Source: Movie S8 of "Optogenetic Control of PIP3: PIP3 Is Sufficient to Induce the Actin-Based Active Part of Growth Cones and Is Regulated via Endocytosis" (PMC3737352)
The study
The authors use light-controlled proteins and live confocal imaging in cultured hippocampal neurons from E16.5 mouse embryos to study PIP3, the lipid made by PI3-kinase (PI3K), and the actin-based parts of growth cones at neurite tips.

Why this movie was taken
To examine the relationship between the small GTPase Rac1 and PI3K at growth cones. One stage 2 neuron (several neurites, no axon yet) expresses photoactivatable Rac1 (PA-Rac1) and separate mCherry. The greyscale image is mCherry, which shows cell shape; it does not report Rac1 activity or PIP3. The red circle marks the area irradiated with a 405-nm laser (10% power, one pulse every 10 s) from 0 min. The PI3K inhibitor LY294002 (100 µM) is added at 10 min. On-screen labels name the laser and drug. Single panel, one image every 10 s; the clock (min:s) runs from -01:40 to 19:50. No scale bar is visible in the frames seen.

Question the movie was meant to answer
Does the size, shape or movement of the growth cones change during local PA-Rac1 activation and after the PI3K inhibitor is added, and if so where and when?

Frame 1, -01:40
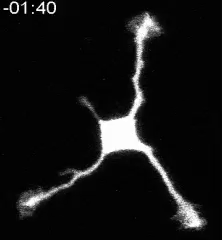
This young hippocampal neuron has not yet chosen an axon: three long neurites of broadly similar length and one short, thin process leave its soma, and one long neurite carries a fine side branch. Each long neurite ends in a growth cone. Because free mCherry fills the cytoplasm, its signal roughly follows cell thickness, so the bright core of each cone is probably the thick central region where microtubules and organelles arrive, and the dim fringe the thin, actin-rich lamella. The close-up shows this in the cone of the branched neurite, where a faint veil flares around a bright core.

In growth cones generally, GTP-bound Rac1 drives Arp2/3-dependent branched actin assembly through the WAVE complex, pushing the lamella outward, while actomyosin retrograde flow and disassembly draw it back. PI3K makes PIP3, which can recruit Rac activators; Rac can in turn promote PI3K activity, so the two may form a positive loop. Light uncages PA-Rac1 directly, bypassing those activators, and LY294002 will then test whether the cone's response still needs PI3K.

For now, the neuron is unstimulated. All three large cones are already spread, giving a baseline of shape, though one frame cannot show how fast they move.

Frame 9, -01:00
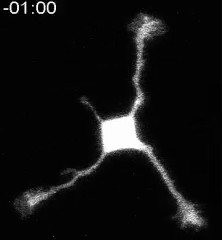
Before any activating light, the growth cones are already remodelling, probably through ordinary local turnover of actin by the neuron's own Rac and other regulators. Over 40 s the cone of the unbranched upper neurite rounds out: the thick core that ran to its tip as a spike breaks up by -01:10, and its lamella reaches slightly farther to one side. The cone of the branched neurite pushes its thin veil a little forward, while the third cone holds its position and only reshapes its edge. Neurite lengths and the side branch barely change, so protrusion and withdrawal seem close to balanced behind the leading edges.

The drop in mCherry along all neurites at -01:00 is too uniform and abrupt for thinning and probably reflects a focus shift, which could also exaggerate the loss of the cores. These small, unsynchronised changes are the baseline that any Rac1-driven response must exceed.

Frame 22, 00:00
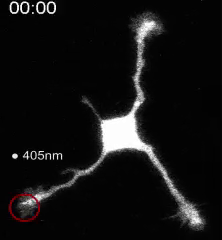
The growth cones keep remodelling by their own activity up to the first light pulse, so these changes belong to the baseline. In the cone of the branched neurite, a thin rib runs forward from the thick core to the leading edge by -00:30, and the core then extends along it while the front of the veil draws back slightly. The rib may be an actin bundle or microtubules pushing forward with cytoplasm. The unbranched lower cone puts out fine, filopodium-like spikes on both sides, probably bundled actin, without advancing clearly.

The upper cone's core is compact and whole by -00:50, while its neurite is still dim, but the spike that ran to the tip has not come back by 00:00. Cytoplasm therefore probably did withdraw from that tip, leaving an even cap of lamella around a shorter core.

At 00:00 the 405-nm spot covers the distal part of the branched neurite's cone. In PA-Rac1, light frees Rac1 from its LOV domain within seconds and the dark state returns over roughly a minute or less, so 10-s pulses should sustain activity. Nothing seen so far can be credited to it; the other cones serve as internal comparisons.

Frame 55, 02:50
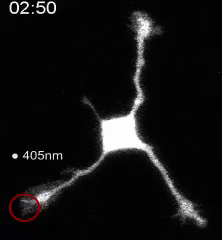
The irradiated growth cone is now spreading a thin lamella, but backward along its neurite rather than forward. The veil beside the core has barely grown at 00:30, lengthens by 01:20, and by 02:50 flanks a long stretch of shaft toward the side branch, with a smaller veil on the opposite side. The cone and distal shaft now cover roughly 12 to 18% more area than at the first pulses. This steady growth exceeds the baseline flicker and fits Rac1-driven branched actin assembly. Much of it lies outside the spot, so lit PA-Rac1 may diffuse before returning to the dark state, or endogenous signalling, perhaps through PI3K, may relay it; scattered light is also possible.

The front does not advance. The thick core withdraws toward the shaft, and from about 01:50 the neurite gradually straightens near the branch, suggesting rising tension, perhaps from actomyosin pulling.

The unlit cones do not expand: the upper one loses lamella on one side, the lower one narrows to a blunt tip, and each covers nearly a tenth less area. Competition for shared components is possible, but so is ordinary remodelling.

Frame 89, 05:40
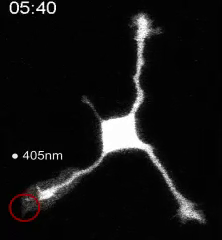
The irradiated growth cone is turning its distal shaft into a lamella-bearing sheet, and cytoplasm is collecting in it. Between 02:50 and 04:40 the veil on the far side from the side branch lengthens along the shaft. The branch itself broadens, and by 05:40 its thin sheet has merged with the cone's veil, leaving the shaft as a thick rib with lamella on both sides. The slow, stepwise spread over minutes fits active Rac1, or signals downstream of it, building branched actin progressively farther from the lit tip.

Meanwhile mCherry in the stimulated neurite rises by about a quarter, although the unlit shafts keep their brightness, so the neurite probably gains volume as it widens. In hippocampal neurons, PA-Rac1 activated at a neurite's base likewise starts actin waves that widen the shaft and raise microtubule assembly (PMC4805541).

The neurite does not lengthen. Its lit front becomes smaller and fainter, though 405-nm bleaching of mCherry could exaggerate this, while the core stays behind it and sends a short spur sideways by 05:40.

The unlit cones build no comparable veil: the upper one narrows slightly, and the lower one's thick tip thins, leaving a broader base. Both lose a little area, so spreading is confined to the stimulated neurite, with PI3K's role still untested.

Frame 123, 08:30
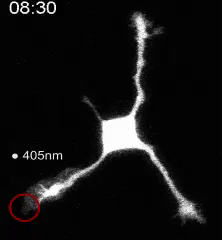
The stimulated neurite now loses lamella on one side while keeping it on the other, so Rac1-driven spreading has become lopsided. Veils flank both sides of the shaft until about 07:00. By 07:30 the veil facing the unlit lower neurite has largely drawn in, and the shaft kinks toward it. By 08:30 the kink has smoothed and a thicker shaft runs along that margin, suggesting that the sheet's cytoplasm was folded back into the shaft. Weakened adhesion with actomyosin pulling, or microtubules pushing into the collapsing sheet, could do this. The opposite veil persists, probably because actin assembly there still balances withdrawal.

Folding alone does not explain the thickening: mCherry in this neurite rises by another tenth while both unlit cones lose about a tenth, so cytoplasm is probably still moving in. The thick core shifts slightly toward the soma and extends short spurs forward by 08:30, while the lit front stays faint and does not advance.

The unlit cones reshape and shrink slightly: the lower one rounds up with fine spikes, and the upper one keeps a thin side projection. LY294002 is not yet present, so lamella can be lost without PI3K inhibition, and later retraction must be judged against this.

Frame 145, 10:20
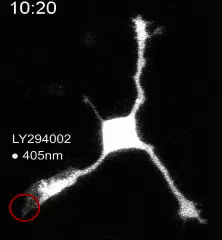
Before the inhibitor arrives, the stimulated neurite is still cycling between lamella growth and withdrawal. The veil facing the unlit lower neurite, drawn in by 08:30, spreads again by 09:20 to 09:40, so its earlier loss was reversible and Rac1-supported actin assembly probably continued there. By 10:00 it is withdrawing along the core, leaving a short spur pointing toward the soma. The neurite has by now gained about 70% more mCherry than at the first pulses, while both unlit cones have lost about a fifth of their area and signal, so light has been followed by a net shift of cytoplasm toward the lit cone.

By 10:20, with LY294002 just added, the core forms a thick, broad wedge along that margin, and less thin veil remains on the opposite side. The lamella may be folding into thicker cytoplasm, as expected if contraction outpaces assembly, and the withdrawal began before the drug label appears. However, all three cones brighten together by a similar 12 to 14% as hazy patches appear in the background, so a focus shift during drug addition probably accounts for part of the apparent thickening; later frames must show whether it lasts. The unlit cones change too: the upper one starts to lose its rounded cap and the lower one loses fine side spikes.

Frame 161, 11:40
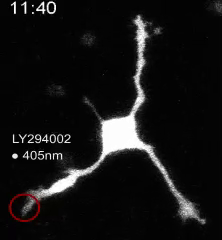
The stimulated growth cone now collapses its lamella on both sides even though the 405-nm pulses continue. By 11:00 the veil on the side-branch side has largely gone, and by 11:40 the broad wedge has contracted into a smooth spindle set back from the lit tip, with a short stub near the branch. The area covered returns close to its size before light, so the spreading gained in ten minutes is lost in under two. The tip stays inside the spot but narrows to a denser strip, so the cone folds inward without pulling up its far end, which probably remains attached.

This loss is more complete than the earlier one-sided withdrawal. It fits falling PIP3 weakening actin assembly while contraction continues. In prostate cancer cells, however, LY294002 blocked new PA-Rac1 lamellipodia but had little effect on ones already extended (PMC4029798), so rapid collapse need not follow from PI3K loss alone. The prior withdrawal, the disturbance of drug addition and off-target effects at 100 µM remain alternatives.

The unlit cones are affected unequally: the upper one sheds its cap, its tip narrowing by nearly a fifth since 10:00, and its side projection thins at its base, while the lower one stays spread.

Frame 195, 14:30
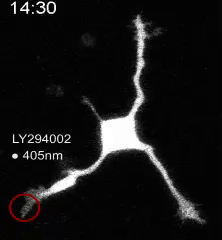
The stimulated neurite now stays collapsed, with contraction and disassembly still outweighing lamella growth despite continuing 405-nm pulses. Its thick core remains a compact spindle for nearly three minutes, and no broad veil returns along the shaft. The one-sided withdrawal seen before the drug reversed within about two minutes, so this longer failure to re-spread fits a need for PI3K in building new lamella, the step most sensitive to PI3K inhibitors when PA-Rac1 drives prostate cancer cells (PMC4029798). Fatigue after repeated irradiation or off-target drug effects remain possible.

Actin-based protrusion has not stopped altogether. A small, thin veil widens slightly just behind the lit tip by 14:00 to 14:30, and a faint tuft persists near the former side branch. The tip holds its place in the spot, so it probably remains attached.

The lower unlit cone keeps its spread body with a spiky edge. The upper one slims further until about 12:20 and then holds as a narrow shaft with fine spikes near its tip, probably filopodial actin bundles. It has lost lamella since the drug was added, so the drug, or the disturbance of adding it, may act beyond the lit neurite, though not equally on every cone.

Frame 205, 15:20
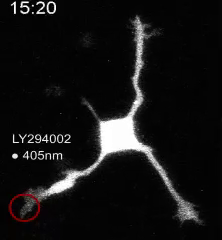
The stimulated neurite remains collapsed: over these 50 s its thick core stays a spindle and shortens slightly as its tip-side end draws back toward the soma, and no broad lamella returns along the shaft despite continued pulses. More than five minutes after LY294002 was added, the failure to re-spread has outlasted the earlier reversible withdrawal, consistent with PI3K being needed downstream of, or alongside, light-activated Rac1, though fatigue and off-target inhibition are still not excluded.

The small veil behind the lit tip persists without spreading toward the soma, so residual actin assembly probably only balances withdrawal there. The tip stays attached in the spot.

The unlit lower cone keeps a spread, spiky body, and the upper tip retains its fine spikes while its side projection looks thinner. The soma and unlit neurites shift together by a small amount, more likely drift than traction, and the slight dimming of the neurites need not mean thinning.

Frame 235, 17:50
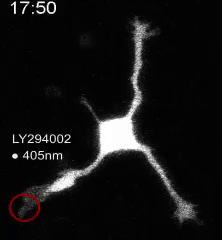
The stimulated neurite stays collapsed, and its thick core keeps gathering toward the soma under continued pulses. The spindle shortens by about 14% between 15:20 and 17:50 because its tip-side end draws back while its soma-side end holds. Contraction, or cytoplasm moving back along microtubules, could do this. The stretch left behind, between core and lit tip, fades from dense shaft to a thin veil as the core leaves it. The veil covers about the same area as before but is dimmer, so it is probably flattening rather than growing; repeated 405-nm bleaching of mCherry could add to this.

At the soma-side end, the faint tuft left near the former side branch gives way by 17:50 to a narrow rim against the core, so remaining membrane is either being drawn in or spreading slightly there. The tip does not withdraw from the spot. No broad veil like the pre-drug one returns over more than seven minutes in LY294002. Light-activated Rac1 may still support a little actin assembly, but does not rebuild the large lamella; loss of PI3K activity, fatigue and off-target inhibition could each explain this.

Among unlit cones, the upper tip changes its spikes without widening overall, and the lower one stays spread and spiky, showing that remodelling continues in the drug.

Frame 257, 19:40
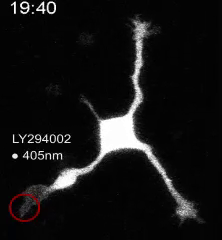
The stimulated neurite ends the recording still collapsed, while its thick core keeps tightening. Over nearly two minutes the spindle gradually becomes shorter and rounder as its tip-side end draws toward the soma, and the narrow rim beside it is absorbed, so that rim was the last of a withdrawing sheet rather than new spreading. Contraction, or cytoplasm flowing back along microtubules, could gather the core this way.

Beyond a narrow neck, the thin veil behind the lit tip smooths into a small rounded fan without spreading along the shaft, and the tip stays anchored in the spot. Weak actin assembly probably persists there, but nearly ten minutes of pulses in LY294002 rebuild no broad lamella.

The unlit cones keep spiky, shifting edges. Gathering of cytoplasm into a swelling is confined to the stimulated neurite, but lasting loss of lamella is not: the upper unlit tip is still as narrow as it became after the drug was added. This fits a need for PI3K in rebuilding Rac1-driven lamella, but one cell without a vehicle control cannot exclude fatigue, light damage or off-target inhibition.

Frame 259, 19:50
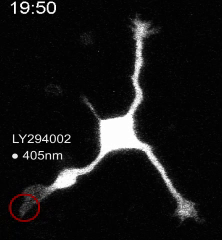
The neuron does not visibly change shape over these last 10 s. The stimulated neurite keeps its compact core, narrow neck and small thin fan, with its tip still in the spot. The lamella therefore stays collapsed to the end despite continued pulses, and this interval is too short to show whether the core is still tightening. The unlit cones keep their spiky outlines, and their slight edge changes are no larger than ordinary frame-to-frame variation.

Across the movie, Rac1 activation was followed by lamella spreading back along the lit neurite, without forward advance, and by cytoplasm collecting there. That spreading became unstable before the drug and was lost within about two minutes of adding LY294002. Local light damage is possible but less likely: in the study's Movies S4 and S5, growth cones given the same laser power and pulse rate for about 20 min grew instead of collapsing, though they carried a different photoswitch and the spot was wider. Exhaustion is harder to dismiss. In Movie S7, without drug, a lamella raised in mid-neurite condensed within about four minutes into a swelling that moved to the soma, and the lit site stayed narrow under further pulses. mCherry cannot show whether PIP3 or Rac1 activity fell.

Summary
Growth cones spread when branched actin assembly, promoted by Rac1, outpaces retrograde flow and actomyosin contraction. PI3K can activate Rac through PIP3, and Rac can feed back to PI3K. mCherry shows only the resulting cell shape and, roughly, cytoplasm volume. Before light (-01:40 to 00:00), all three large cones remodelled without clear advance. During pulses at one cone, lamella spread back along its shaft, clear by 02:50, and merged with the side branch by 05:40, while the lit front did not advance. By 10:00 this neurite had gained about 70% more mCherry, and both unlit cones had shrunk by about a fifth. One side withdrew by 08:30, spread again by about 09:40, then began withdrawing by 10:00. After LY294002 was added at 10:00, lamella collapsed on both sides by 11:40 and no broad veil returned. The thick core became a spindle, then a rounded swelling nearer the soma by 19:50; a small fan and the anchored tip remained. Contraction probably exceeded PI3K-dependent assembly, but exhaustion of the response could also explain this.

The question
Partly answered. During PA-Rac1 activation the lit cone changed size, shape and movement: lamella spread toward the soma, mostly outside the spot, the neurite thickened, and the core moved back (-01:40 versus 02:50; also 05:40 and 10:00). After LY294002 the lamella was lost by 11:40, returning the covered area to about its pre-light size, and did not recover (10:20 versus 15:20 and 19:50). The lower unlit cone stayed spread, but the upper one also lost lamella after the drug, its tip narrowing by about a quarter by 12:20. The timing is consistent with Rac1-driven spreading needing PI3K, but withdrawal had begun before the drug. In prostate cancer cells LY294002 blocked new PA-Rac1 lamellipodia yet barely affected extended ones (PMC4029798). One cell, with no vehicle, light-only or inactive-Rac control and no PIP3 or Rac1 readout, cannot establish cause.

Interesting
1. Lamella grew mainly behind the lit tip. Active Rac1 may diffuse, a relay may spread, or intense light may suppress the tip itself. The pattern is clear; the cause is uncertain. Image a Rac or PIP3 sensor spectrally compatible with 405-nm activation, and compare light doses and light-insensitive PA-Rac1.

2. Both unlit cones shrank by about a fifth while the lit neurite gained mCherry (00:30 to 10:00), and neither recovered its area after the lit cone collapsed. Cones may compete for actin regulators, membrane or cytoplasm; the lack of recovery could reflect the drug, and unrelated remodelling is possible. The opposite trends are measured; the link between them is a guess. Repeat in many neurons, with mock illumination and without drug, and correlate cone areas over time.

3. The lit neurite's core moved toward the soma and compacted into a swelling while its tip stayed attached. In the study's Movie S7, a lamella raised in mid-neurite by a PI3K photoswitch also condensed and moved to the soma without drug, so this may be a retrograde wave running its course. Contraction, microtubule-based transport or early injury are alternatives. The shape change is certain, the mechanism a guess. Label microtubules and organelles, inhibit myosin II, give light for 20 min without drug, and test recovery after light and drug removal.

